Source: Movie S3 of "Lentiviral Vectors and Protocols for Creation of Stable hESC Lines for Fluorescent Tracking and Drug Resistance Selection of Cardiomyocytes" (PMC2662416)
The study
The authors build lentiviral vectors that put fluorescent proteins or drug-resistance genes into human embryonic stem cells (H9 line for the experiments shown), differentiate the cells as embryoid bodies, and test the resulting lines.

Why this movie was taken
It is part of the description of a line carrying two vectors, αMHC-Puro/Rex-Neo and αMHC-mCherry/Rex-Bla. Undifferentiated cells were selected with G418 and Blasticidin. The field is part of an embryoid body plated on gelatin-coated culture plastic, not treated with Puromycin, so other cell types may be present. mCherry is driven by the cardiac αMHC promoter and is meant to mark cardiomyocytes. The caption lists phase contrast and fluorescence images; the first and last frames are single grey, phase-contrast-like views without labels, so it is unsure whether or when fluorescence appears. Day of differentiation, frame interval and scale are not given. Many of the 54 frames are repeats (about 14 distinct).

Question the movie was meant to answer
Where in the field is the αMHC-mCherry reporter seen, if at all, and do the cells move during the recording?

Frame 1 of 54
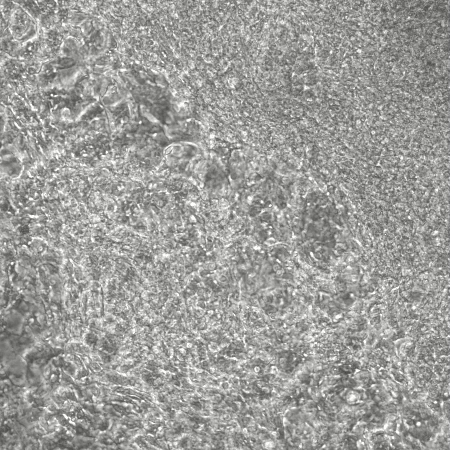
An embryoid body made from H9 human embryonic stem cells has attached to gelatin-coated plastic, and its cells now form a crowded, mixed tissue. While undifferentiated, these cells used the Rex promoter to drive resistance to G418 and Blasticidin, so selection kept the cells carrying both vectors. The αMHC promoter should stay silent until a cell takes on cardiac fate, then drive mCherry and Puromycin resistance. Because no Puromycin was given, non-cardiac cells have not been removed, and any cardiomyocytes must share the tissue with them.

In other hESC cultures, such cardiomyocytes often beat spontaneously: each action potential lets in calcium, sarcomeres shorten, and gap junctions pass the excitation on, so a cluster contracts together and tugs on its passive neighbours. The movie can test whether mCherry-positive cells lie where tissue moves.

At this moment the tissue looks heterogeneous. One side is a finely granular, fairly uniform region, probably densely packed cells; it borders a coarser area with rounded, sharply outlined structures, and strands of aligned, elongated cells run through the lower part. Phase contrast arises from thickness and refractive index, so it cannot identify cardiomyocytes here. No distinct mCherry signal is visible, and a single frame cannot show beating.

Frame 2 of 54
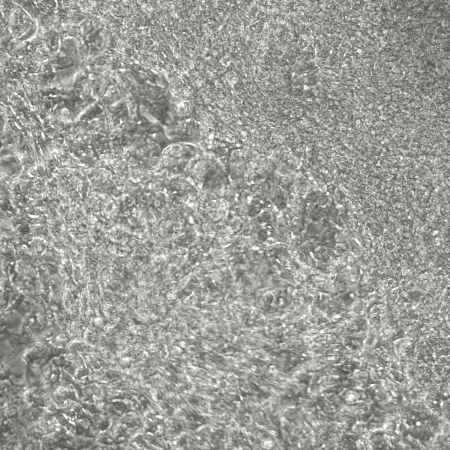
A patch of the coarser tissue is pulled inward, most likely by contracting cardiomyocytes. Across the lower central region the fine cell texture has shifted and smeared into streaks that fan out from a focus between the thin upright strand and the curved parallel lines, on the side away from the dense granular region. Tissue on the granular side moves toward this focus, tissue below it moves up to meet it, and cells at the far edge move the opposite way, by up to about one hundredth of the field's width. The dense granular region stays put, so the dish did not move; the coarse tissue along the border follows only weakly.

Converging movement from several sides is what coupled cells produce when their sarcomeres shorten and they draw passive neighbours in through shared junctions and matrix. A stage shift would move everything one way, and crawling cells would need to change course together. The streaks are probably cells moving during the exposure, not newly aligned fibres. One displacement cannot show rhythm; a return to the earlier position would strengthen the case for beating. This phase-contrast view cannot report αMHC promoter activity.

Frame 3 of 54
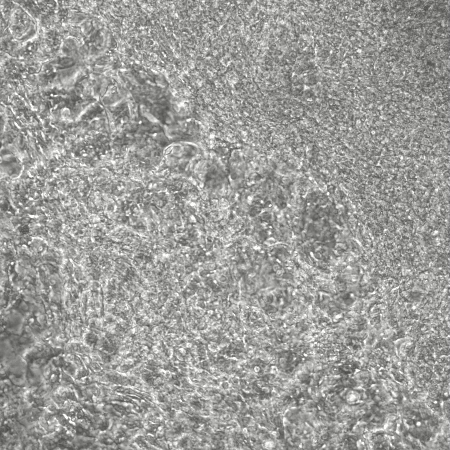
The patch has already sprung back, so its cells are most likely relaxing at the end of a beat. The streaks across the lower central tissue have gone, small round cells and fine strands are distinct again, and the sheet has recovered about 95% of its inward displacement. Cells have moved outward from the focus, each reversing its own earlier path, and now lie almost exactly where they began, while the dense granular region has stayed put.

A converging pull followed by near-complete recoil is what a contraction predicts. Crawling cells would not all retrace their steps, and fibres would not assemble and vanish so quickly. The tissue therefore behaves as an elastic sheet: junctions and matrix keep neighbours in order during the pull and restore their spacing afterwards.

In stem-cell-derived cardiomyocytes, relaxation follows removal of calcium from the cytosol, by pumping into stores and export from the cell (PMC4586503). That step is invisible here, but it would let stretched neighbours draw the shortened cells out again. The movement cannot yet be matched to αMHC activity, because phase contrast does not report mCherry.

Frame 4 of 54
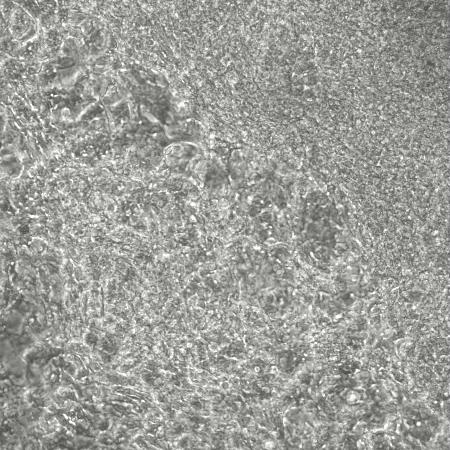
The tissue is at rest after its recoil: the last few per cent of inward displacement have gone, and no new pull follows. Round cells, the dark clusters and the cells along the granular border keep their positions, and the patch now matches its position before the contraction, perhaps a trace farther outward. Only fine texture changes within it, with a thin upright strand looking slightly crisper, which may be the last settling of the sheet or a slight focus change.

Because the cells sit where they did before the pull, this is a relaxed state and not a held contraction. If cardiomyocytes drove the beat, their sarcomeres are probably at resting length, with little active tension on the neighbours, until pacemaker activity triggers another action potential. The frame interval is unknown, so this rest cannot be timed. Cardiac identity is still inferred from movement alone.

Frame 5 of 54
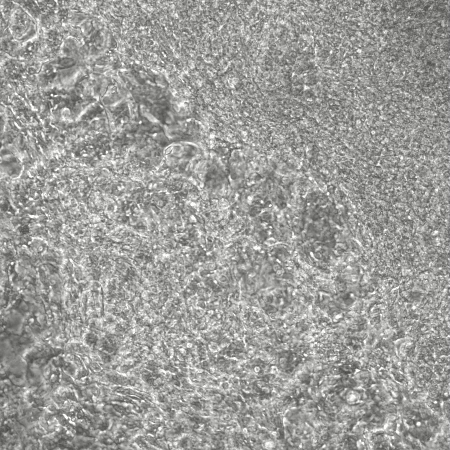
The tissue did not visibly contract over this interval. The round cells of the lower central patch, the cells along the border and the bright landmarks inside the densely packed region all keep their places, very close to where they lay before the pull. Only the finest grain of the dense region differs, with no shared direction, so it is not evidence of contraction there.

The patch has therefore returned to its own resting arrangement, as expected if its cells are between contractions: elastic junctions and matrix hold the spacing, and any cardiomyocytes probably have low cytosolic calcium and relaxed sarcomeres. A brief hold at the end of shortening would have left cells displaced toward the focus, and they are not. Without a frame interval the rest has no duration, and phase contrast leaves the patch's αMHC activity unassigned.

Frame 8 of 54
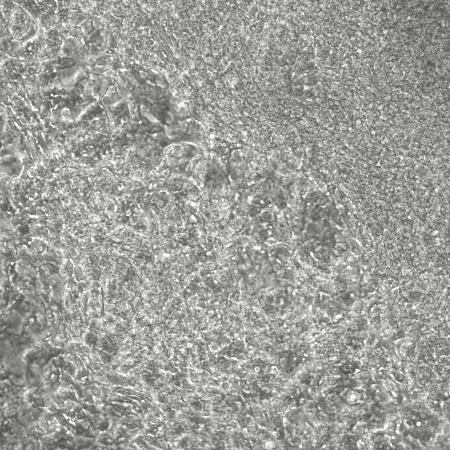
The patch stays relaxed and no new contraction reaches it, but its cells creep very slightly farther outward. The creep follows the reverse of the earlier pull and amounts to only a few per cent of it, too little to see by eye; the small round cells, the upright strand and the dark clusters beside the granular border look unmoved.

This slow lengthening probably means the sheet is still settling after the beat, as viscous matrix and passive neighbours give way more slowly than the first elastic recoil, or as the last active tension fades. It could also mean that the tissue was not fully relaxed when recording began, perhaps because of an earlier beat that was not recorded. A small drift in focus is possible.

Either way the force was brief: cells crawling fast enough to explain the pull would have kept moving. The pause cannot be turned into a beat rate, and this phase-contrast view cannot show whether the αMHC promoter is active.

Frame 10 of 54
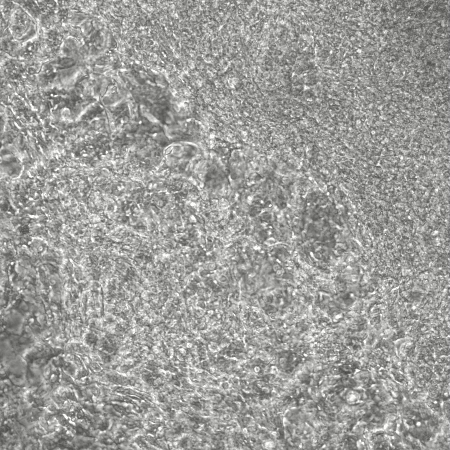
The tissue shows no new contraction; instead the recording has started again. The patch crept slightly farther outward to the end of the rest, and then its cells, strand and surroundings all took up exactly their opening positions, down to the fine grain. Living tissue would not reproduce every detail of an earlier moment, so this view is the opening exposure shown again. The small change of grain inside the patch is the step from the end of the sequence back to its start, not tissue starting to contract.

The physiological record so far is therefore one pull, one rapid recoil and a rest with slow outward settling. That already separates a brief contraction from crawling, but it does not show rhythm. The opening position is slightly more drawn in than the end of the rest, which may mean that the tissue was still relaxing when recording began. The phase-contrast view leaves αMHC activity untested.

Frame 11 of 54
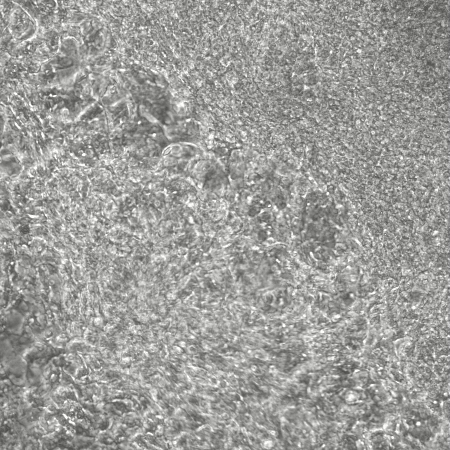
The inward pull seen at the start is shown again, so it gives a second look at the same beat, not evidence of another one. Every streak and cell position matches the first pull, which two separate contractions would not do so exactly.

The second look supports a contracting focus. The streaks fan out, oblique one way in the lower part and the other way nearer the border, and narrow toward one place. The ring-shaped cell and its neighbours shift toward that place, as do cells below it, while cells at the far edge move the opposite way. Active cells near the focus are probably shortening after an action potential raises their calcium, and passive tissue around them is being drawn in.

Coarse tissue farther along the border also shifts by a smaller amount, so it either carries the pull or contracts weakly itself. The dense granular region barely moves. Neither rate nor rhythm can be read from a replay, and cardiac identity still rests on movement.

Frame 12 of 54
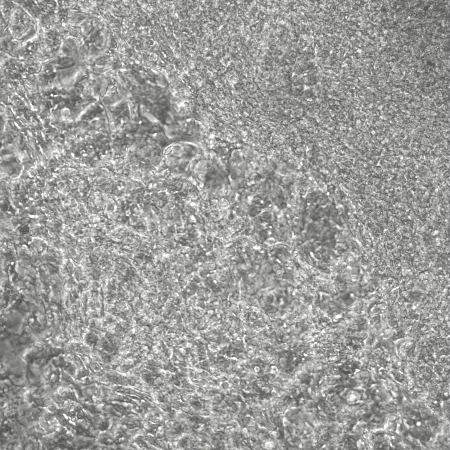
The recoil of the same beat is shown again: the patch springs outward, and its cells return almost completely to rest. The ring-shaped cell and its neighbour move back outward together, the fan of streaks gives way to sharp texture, and the upright strand is distinct again, while the dense granular region stays put. This supports contraction over crawling for that one beat, but adds no independent repeat.

Underneath, cardiomyocytes are probably pumping calcium back into stores and out of the cell, so sarcomeres lengthen while stretched matrix and passive neighbours pull the sheet outward. Rounded structures farther along the border shift back too, so they took part in the same deformation.

Near the patch's lower edge, the curved parallel lines return to the form they had before the pull. They are therefore not creases left by incomplete recovery, but part of the resting tissue, probably aligned elongated cells or matrix, that bends when the focus pulls on it and then straightens out.

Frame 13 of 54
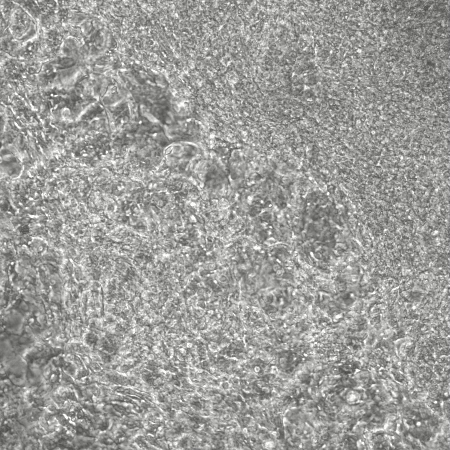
The patch is at rest in the replayed sequence: the recoil is over and no new pull follows. The ring-shaped cell, the upright strand and the coarse structures along the border all hold their places. Only fine texture differs, with one small round cell in the lower patch looking crisper, which could be a last slight settling of the sheet through focus.

This is the same early rest as after the first showing, so it confirms the order of one beat, displacement, quick return and quiet, without showing that it repeats. Any cardiomyocytes here have probably cleared most of their cytosolic calcium, leaving passive neighbours and matrix to hold the sheet's shape.

The curved parallel lines keep their resting form, consistent with aligned elongated cells or matrix. Phase contrast does not report the αMHC promoter, so its activity remains untested.

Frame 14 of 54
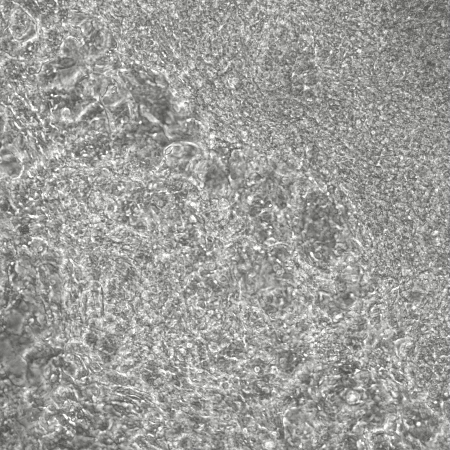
The tissue stays at rest within the replay, with no sign of another pull. The ring-shaped cell, the upright strand, the dark clusters along the border and the bright landmarks within the dense region all keep their positions. Only the finest grain in the dense region differs, without a shared direction, so it is not evidence that those cells are contracting.

The quick part of the elastic return is complete. If cardiomyocytes drove it, they are now likely between action potentials, with cytosolic calcium low and little active tension on their neighbours. Because this rest is the one already seen, it says nothing about how regularly the tissue beats. The phase-contrast view does not link the movement to αMHC activity.

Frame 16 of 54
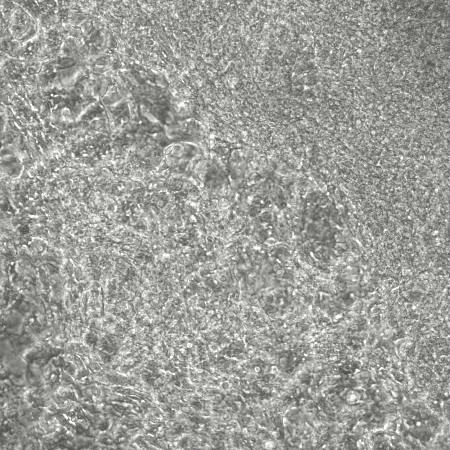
The tissue is still at rest, with no sign of a pull. The ring-shaped cell, the larger bright round cell nearby and the upright strand keep their positions, as do the dark clusters along the granular border. Fine grain within the lower patch looks marginally softer, but without streaks, so it cannot be called the start of a contraction.

These are again the exposures from the first rest, in which the sheet lengthens outward by only a few per cent of the beat. That slight settling fits elastic matrix and junctions holding cells close to their resting spacing. If cardiomyocytes drive the movement, they are probably between action potentials, when slow depolarization of pacemaker-like cells would bring the next beat without changing tissue shape. That electrical step is invisible here, and the replay prevents the pause from being timed. αMHC activity stays untested in phase contrast.

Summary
Part of an attached embryoid body contracts as a mechanically coupled sheet, most likely because cardiomyocytes in it beat. The movie holds two short recordings, each shown three times: nine phase-contrast frames (1–27) and nine mCherry frames (28–54). Each recording contains one beat, so the pulls at frames 11 and 20 replay the pull at frame 2. Real times are unknown.

In phase contrast the lower central patch is drawn inward at frame 2, has recovered about 95% at frame 3 and rests through frame 9, creeping slightly farther outward. In fluorescence the mCherry-positive tissue is pulled inward at frame 29, most strongly at frame 30, is about half recovered at frame 31 and nearly back at frame 32. The still frames show relaxed tissue, not held contraction.

In other stem-cell-derived cardiomyocytes, depolarization lets in calcium, sarcomeres shorten, and calcium removal brings relaxation (PMC4586503). None of these steps is visible here. mCherry dims by about 16% over each fluorescence run and recovers at each replay, so this is probably photobleaching, not falling promoter activity.

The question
The movie answers both parts. αMHC-mCherry is brightest in a cluster at the centre of the patch that moves. It continues as a band through the coarse tissue with rounded structures and as scattered elongated cells toward the lower granular border. It is near background in most of the dense granular region and beyond the cluster's sharp far edge.

The mCherry-positive cells do move. In both recordings, tissue converges on the brightest mCherry cluster and returns, and the two patterns of movement agree closely in direction. This ties the contraction to tissue with an active αMHC promoter, though it does not show that every positive cell contracts or that every negative cell is passive. One beat per recording gives no rate or rhythm, and phase contrast and fluorescence were shown one after the other, so the two beats need not be the same one.

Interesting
First, the pull converges on the brightest mCherry cluster and fades with distance on the granular side. The cluster may hold the most or strongest cardiomyocytes, or be thick tissue that gathers force made throughout the positive network. I am confident of the match, less so of its cause. Calcium imaging with displacement mapping, then laser cuts between the cluster and the band, would separate these.

Second, the dense granular region and the tissue beyond the cluster's sharp edge have little mCherry and barely move. They may lack cardiomyocytes, or be too stiff or too firmly attached to deform. Silence of the reporter is not proof: in another αMHC-mCherry line made from H9 cells, some troponin-positive cardiomyocytes lacked mCherry (PMC8164304). Troponin and connexin-43 staining, plus stiffness measurements, would help.

Third, after the fast recoil the phase-contrast sheet ends slightly farther out than it began, by about 8% of the beat, mostly within the patch. It may still have been relaxing from an unrecorded earlier beat, through slow calcium removal or viscous matrix. Confidence is moderate in the creep, low in the cause, because focus drift could contribute. Longer continuous recording with calcium imaging, before and after blebbistatin, would test this.

